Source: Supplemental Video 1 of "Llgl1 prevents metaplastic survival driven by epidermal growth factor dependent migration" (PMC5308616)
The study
The authors silence Llgl1 with a lentiviral shRNA in two immortalised, non-tumour human breast epithelial lines, MCF12A and MCF10A, and test what this does to cell shape, surface markers, growth, survival, migration and EGF receptor signalling.

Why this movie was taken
It accompanies the scratch wound assays. The cells are MCF12A shLlgl1 cells sorted for high CD44 and low CD49f. They were grown to confluence, scratched, and put in serum-free medium with EGF (20 ng/mL). After 8 h they were imaged by time-lapse confocal microscopy every 10 min for 2.5 h; the video is shown at 2 images per second. The view is a single greyscale panel with no fluorescent marker described; the scratch runs vertically between two cell-covered sides. Black arrowheads were added by the authors to point out individual cells. A small "0" sits in the bottom right corner; its meaning is not stated. No scale is given, and there is no control panel.

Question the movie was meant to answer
How do these cells behave at the edges of the scratch and in the open gap when EGF is present?

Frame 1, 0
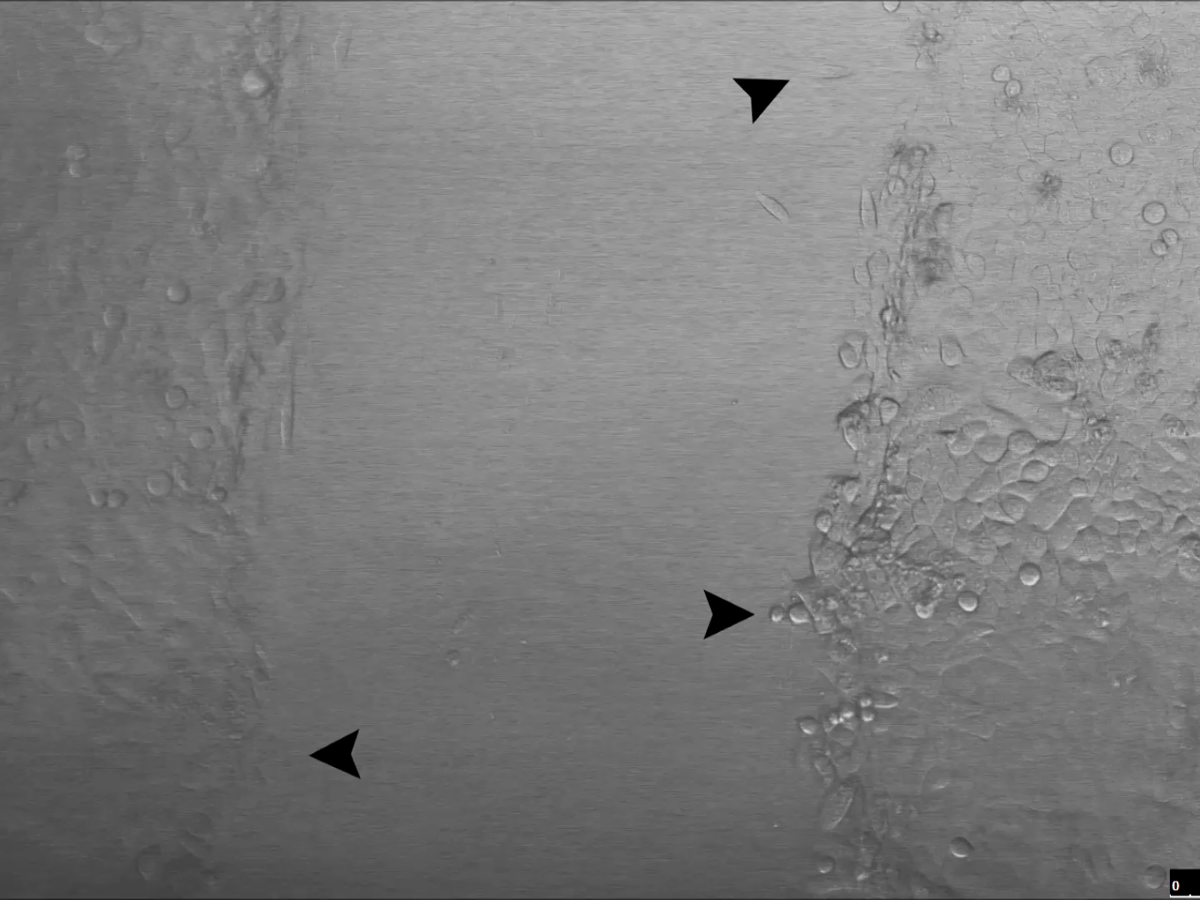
These are human breast epithelial cells depleted of Llgl1, a cortical polarity protein that works with Scribble and Dlg to maintain the basolateral domain and restrain aPKC. In normal epithelia, cells at a wound edge extend lamellipodia but usually keep their junctions, so the sheet advances together. Here EGF is the added growth factor in serum-free medium. Through EGFR it can drive ERK, PI3K and Rac signalling, which promote protrusion and junction remodelling. The movie asks whether these CD44-high, CD49f-low cells advance as a sheet or leave it singly.

About 8 h after scratching, the gap remains wide and mostly cell-free. Behind the better-focused margin, many cells still pack as a polygonal cobblestone, so epithelial contacts persist. The margin itself is ragged, with clumped, probably damaged material and loosely attached cells rather than a smooth, continuous front. Two spindle-shaped cells lie separate from the sheet, one clearly inside the gap, and a thin elongated cell lies near the upper arrowhead. They have probably migrated out, though cells left behind by the scratch could look the same. Rounded cells at the edge and over the sheet could be dividing, detaching or dying. Movement must come from later frames, and without a control none of this can be assigned to Llgl1 loss.

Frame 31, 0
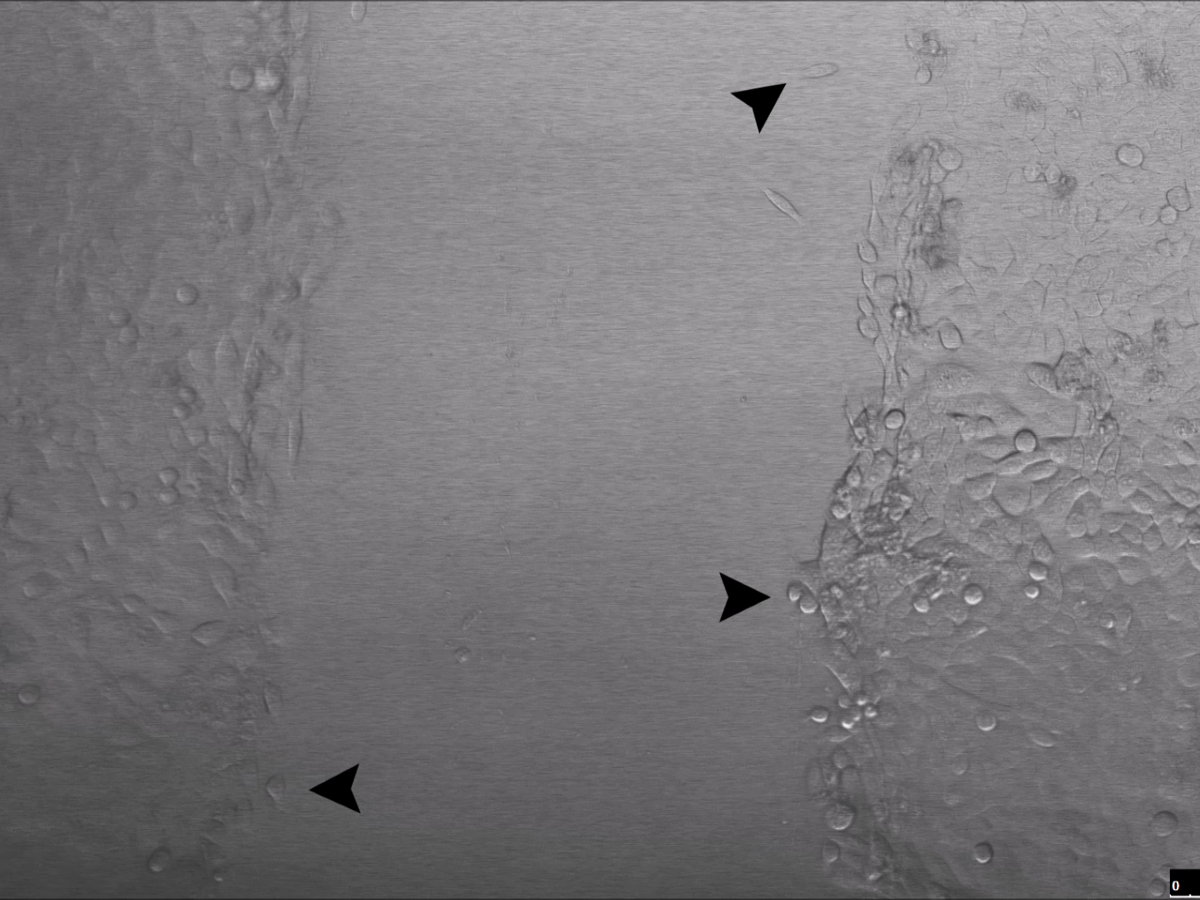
Individual cells at the wound edge are moving and the sheet behind them is dividing, but the sheet as a whole is not yet closing the gap. Measured against fixed debris on the bare substrate, the spindle cell at the upper arrowhead has crept about half its length further from its margin. This supports active migration there, probably through EGFR-driven Rac protrusion, new adhesions and rear contraction. The spindle cell below it has hardly moved, so being isolated does not by itself make a cell motile.

Along the opposite margin, an elongated cell has slid parallel to the edge, and the cell at the lower arrowhead is now distinct just outside the sheet, having moved mainly along the margin. The rounded pair at the middle arrowhead has rearranged while staying at the edge, so rounding, division or partial detachment remain possible.

In both sheets, single spheres have become two smaller touching cells and an earlier pair is flattening among its neighbours, which fits cytokinesis and re-spreading. Cobblestone packing persists behind the front. Edge cells seem loosely coupled, with poor common direction, but Llgl1's part in this remains untested without a control.

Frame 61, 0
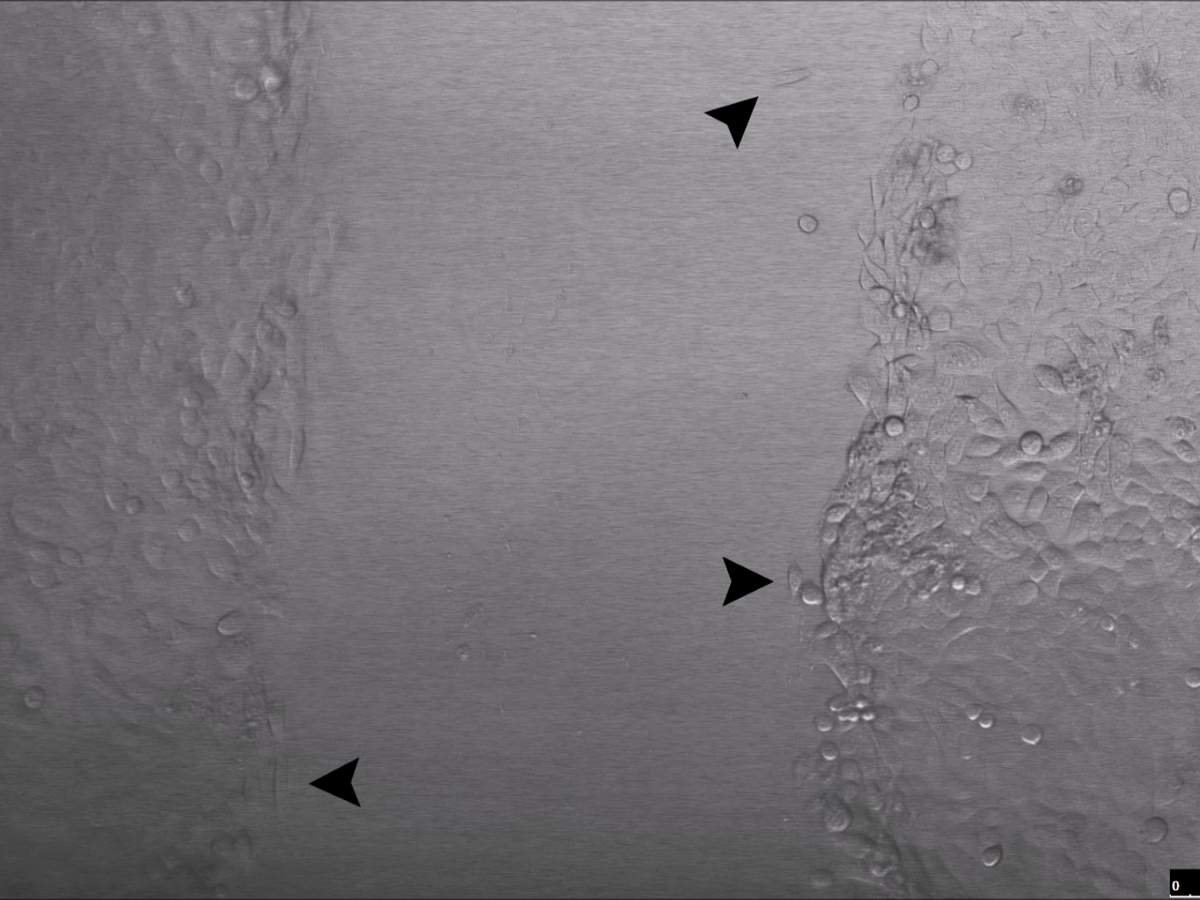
Edge cells are changing shape and adhesion individually, while the sheet still makes little collective advance. The cell at the upper arrowhead has moved further into the gap as a thin spindle, so its migration is persistent. The nearby isolated spindle cell instead first shortened and then became a sphere, drawing back more than a rounded cell's diameter toward its own margin. That is about as far as the upper cell advanced. Its front adhesions probably released and the body contracted toward the end still attached, either on the way into mitosis or because it is detaching; division or re-spreading would tell these apart.

At the margin behind it, one large round cell has been replaced by two smaller touching ones, which fits cytokinesis, though no spindle or furrow is resolved. Rounding does not always end this way: in the opposite sheet a round cell has collapsed into a cluster of small fragments, probably by apoptosis.

At the middle arrowhead, one of the pair has lengthened and spread while its partner stays round, making death of that cell less likely. The cell at the lower arrowhead has narrowed along the margin, perhaps guided by its neighbours, without clearly crossing into the gap.

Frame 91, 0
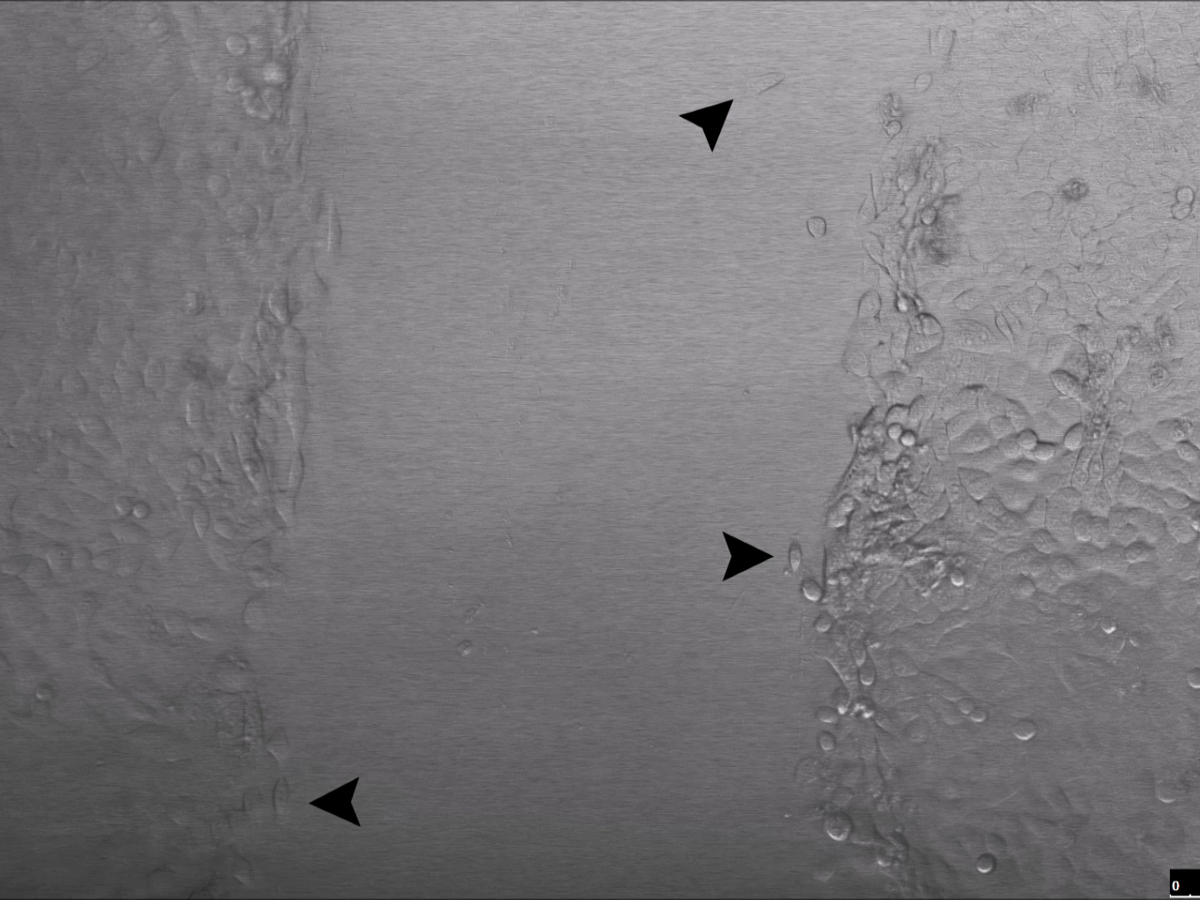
The epithelium is dividing while individual cells migrate. One sphere at the margin and another within the sheet have each become two smaller touching cells, and a third near the far side of the sheet is now two-lobed, all fitting cytokinesis. The pair within the sheet is already flattening among its neighbours, and the earlier pair at the edge is no longer visible as spheres, probably having re-spread. Many rounded cells are therefore mitotic rather than dying. EGF may support this, but these cells probably entered S phase around or before scratching, so the divisions do not prove a response to it.

The upper arrowhead's spindle cell continues into the gap. The isolated sphere has not divided; it has flattened on one side and shifted slightly back toward the margin, perhaps starting to re-spread. At the middle arrowhead, the elongated cell has left its round partner, but by moving along the margin. The lower arrowhead's cell also moves mainly along its edge, so individual movement still exceeds sheet advance.

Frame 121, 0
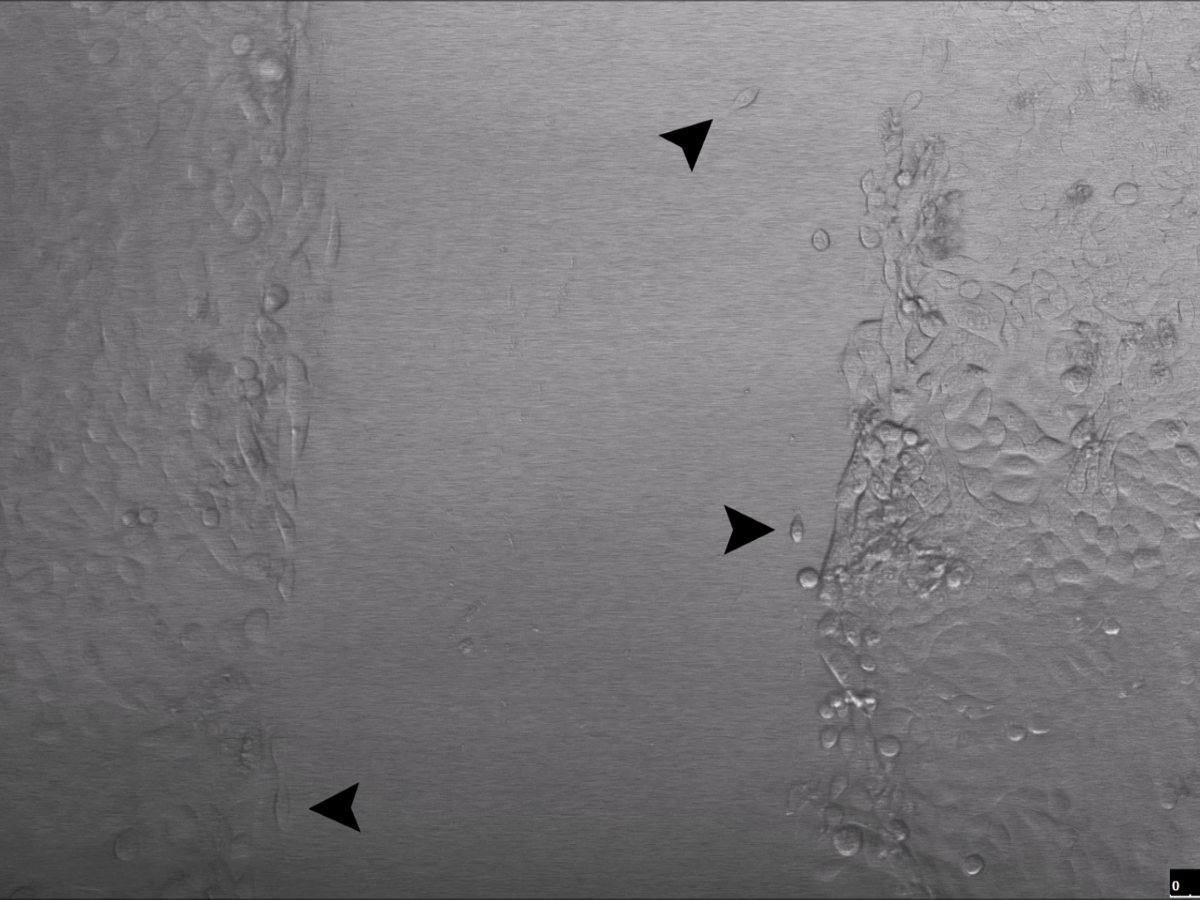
The epithelium is still dividing and rearranging, and only the cell at the upper arrowhead clearly gains ground into the gap. That cell has advanced again relative to fixed debris, changing from a thin spindle to a teardrop with its narrow end leading. This fits a mesenchymal-like cycle in which a front process protrudes and adheres before the body is drawn forward.

Rounded neighbours in the sheet have flattened into the cobblestone, supporting post-mitotic re-spreading and regained contacts. A new pair of touching spheres at the opposite margin is probably another division.

The isolated sphere has neither divided nor re-spread. It has become a compact oval and drifted most of a cell diameter parallel to the scratch, neither into the gap nor clearly back, so my re-spreading suggestion now looks weaker, and poor adhesion is plausible.

The middle arrowhead's cell has shortened while moving along the margin, its round partner remaining behind. The lower arrowhead's cell follows its own edge in the opposite direction, the same way the sheet behind it is slowly drifting, so part of its movement may be shared with its neighbours. Near the middle cell, broad flat edge cells remain joined as a small bulging group, so cohesion is only partly lost.

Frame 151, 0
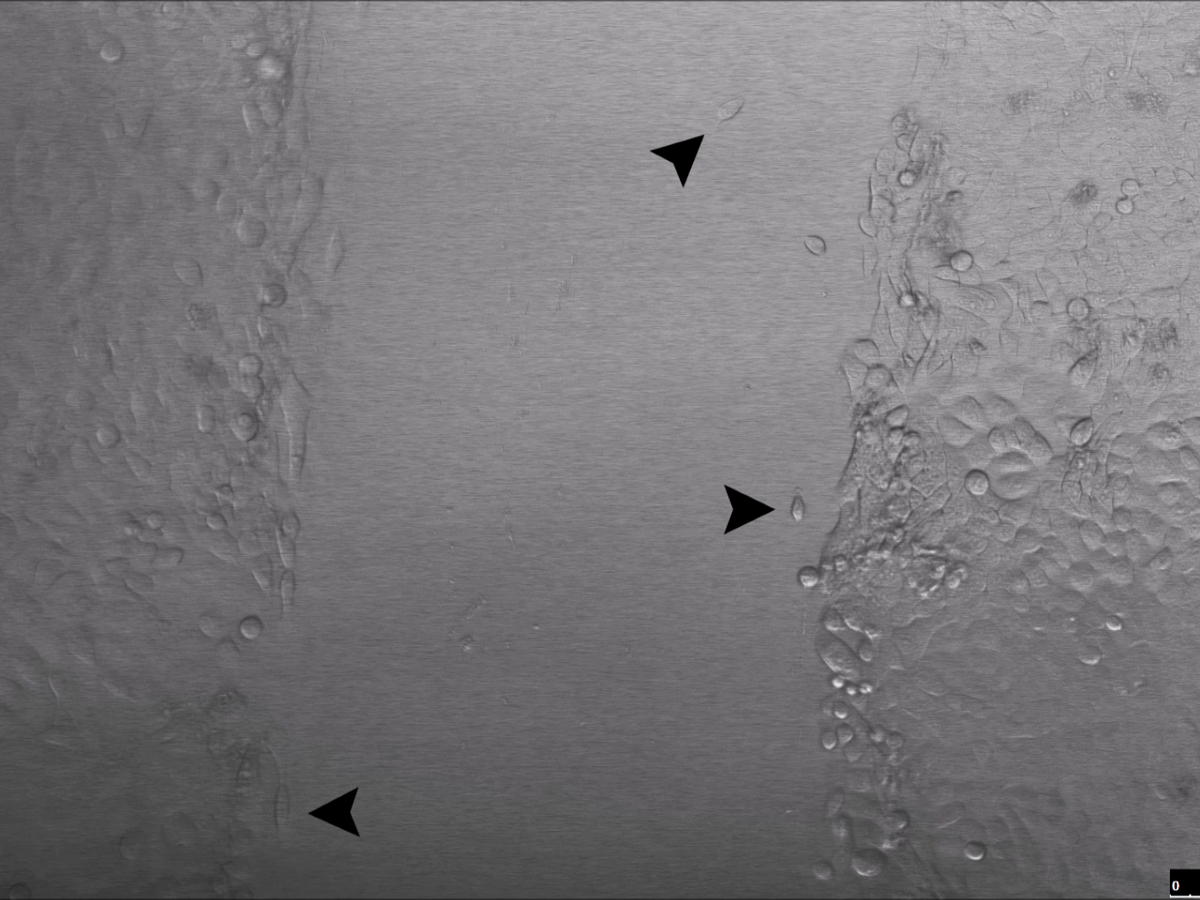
Cells in the sheet are entering and completing division, while two separate cells now show polarised, migratory shapes. One large sphere behind the better-focused margin has become two touching cells, which fits cytokinesis. Other cells, deep in the cobblestone and near the opposite margin, have gone from oval or flattened to spheres. This is probably mitotic rounding, when adhesions are released and cortical tension rises, though only division would confirm it. The pair near the opposite margin is still rounded and touching, slower to re-spread than earlier pairs.

The upper arrowhead's cell has gained more ground in the gap, shortening from a teardrop to a compact spindle, as expected if its rear is retracting. The isolated sphere has become pointed and then lemon-shaped, shifting slightly toward the gap. It is re-adhering and polarising without dividing, so my poor-adhesion reading now looks wrong.

The middle arrowhead's cell again slides along the margin, away from its unchanged round partner, and the lower one barely moves. The sheet edge still makes no clear advance.

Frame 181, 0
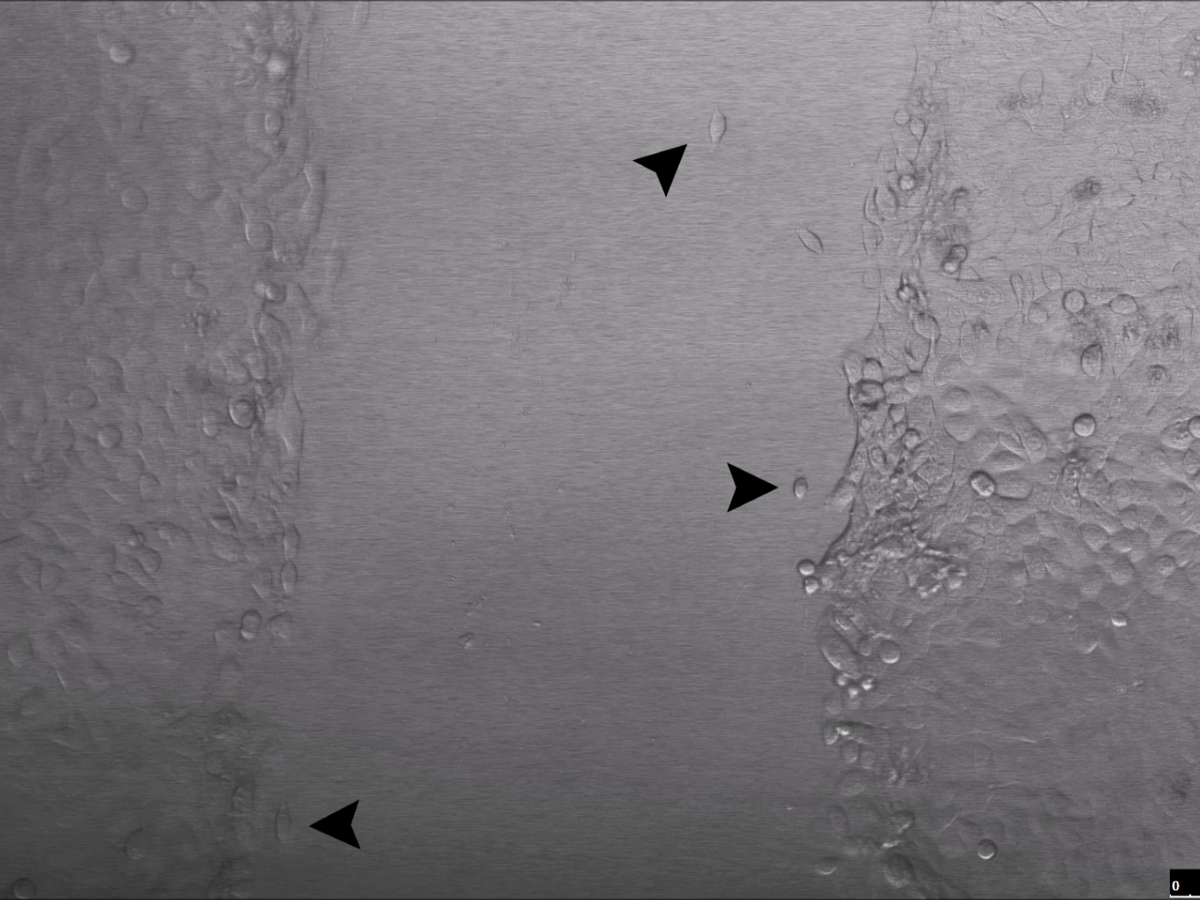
Mitosis now explains how one of the cells left behind at the wound edge ends its rounding. The middle arrowhead cell's round partner, single until the latest frame, has become two smaller touching cells, which fits cytokinesis. Spheres elsewhere in the sheet reach this stage about half an hour after rounding, whereas this cell has been compact since the start and a smooth sphere only for the last 50 minutes or so. Its earlier compactness was therefore probably weak spreading at the edge, followed by mitotic rounding; it and its former neighbour were unlikely to be newborn sisters. Within the sheet, one sphere has become two-lobed and another is elongating, probably in anaphase or early cytokinesis, while a third cell has rounded up.

The upper arrowhead's cell first broadened and then re-elongated parallel to the scratch, gaining only a little ground. It is probably redirecting its Rac-driven front, so its persistence is less fixed than I suggested. The formerly spherical cell has thinned into a spindle with little displacement, so polarity is returning before net migration.

The middle and lower arrowhead cells shortened and kept sliding along their margins. Beside the middle one, an edge cell has extended a flat, lamella-like protrusion, a local advance while the wider front holds.

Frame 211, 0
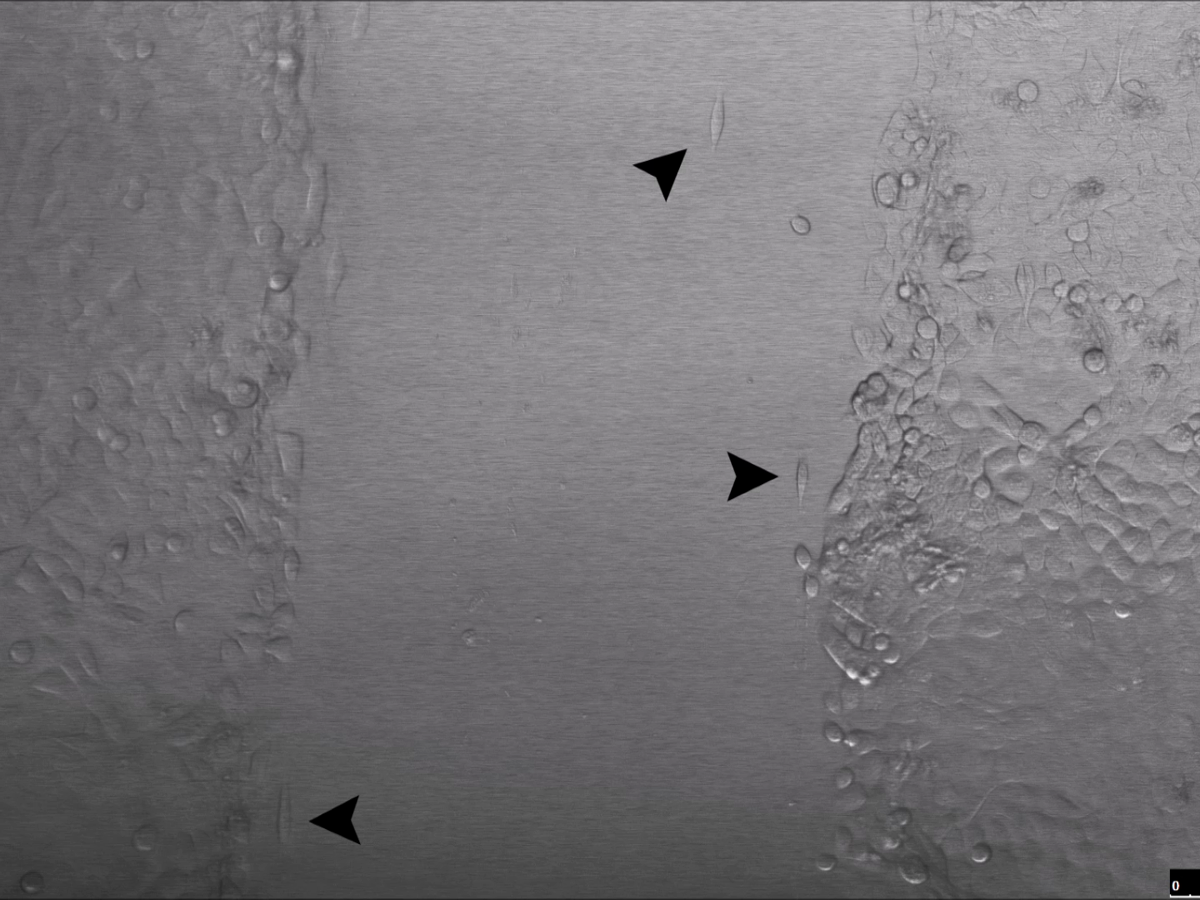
Isolated cells are changing shape far more than they are gaining ground, while the sheet keeps dividing. The three arrowhead cells have all lengthened along the scratch and nearly stopped: the upper one makes no clear advance into the gap, and the middle and lower ones have hardly moved along their margins. They probably extend opposing processes that adhere before one end wins. The unmarked spindle beside the upper cell broadened, then became an oval, shifting most of a cell diameter into the gap. Its second rounding argues against simple mitotic entry and suggests repeated weak adhesion and contraction, so my claim that stable polarity was returning was premature.

At the wound edge, the middle cell's former partner now appears as two tapered, separating cells, which supports division followed by re-spreading. Within the sheet, the two-lobed cell has separated and is flattening, and other spheres have become touching pairs. An edge cell lying inside a crescent-shaped neighbour has rounded, probably for mitosis, while the neighbour still curves around it. The concave margin beside the middle cell has bulged slightly outward, a local collective advance rather than closure.

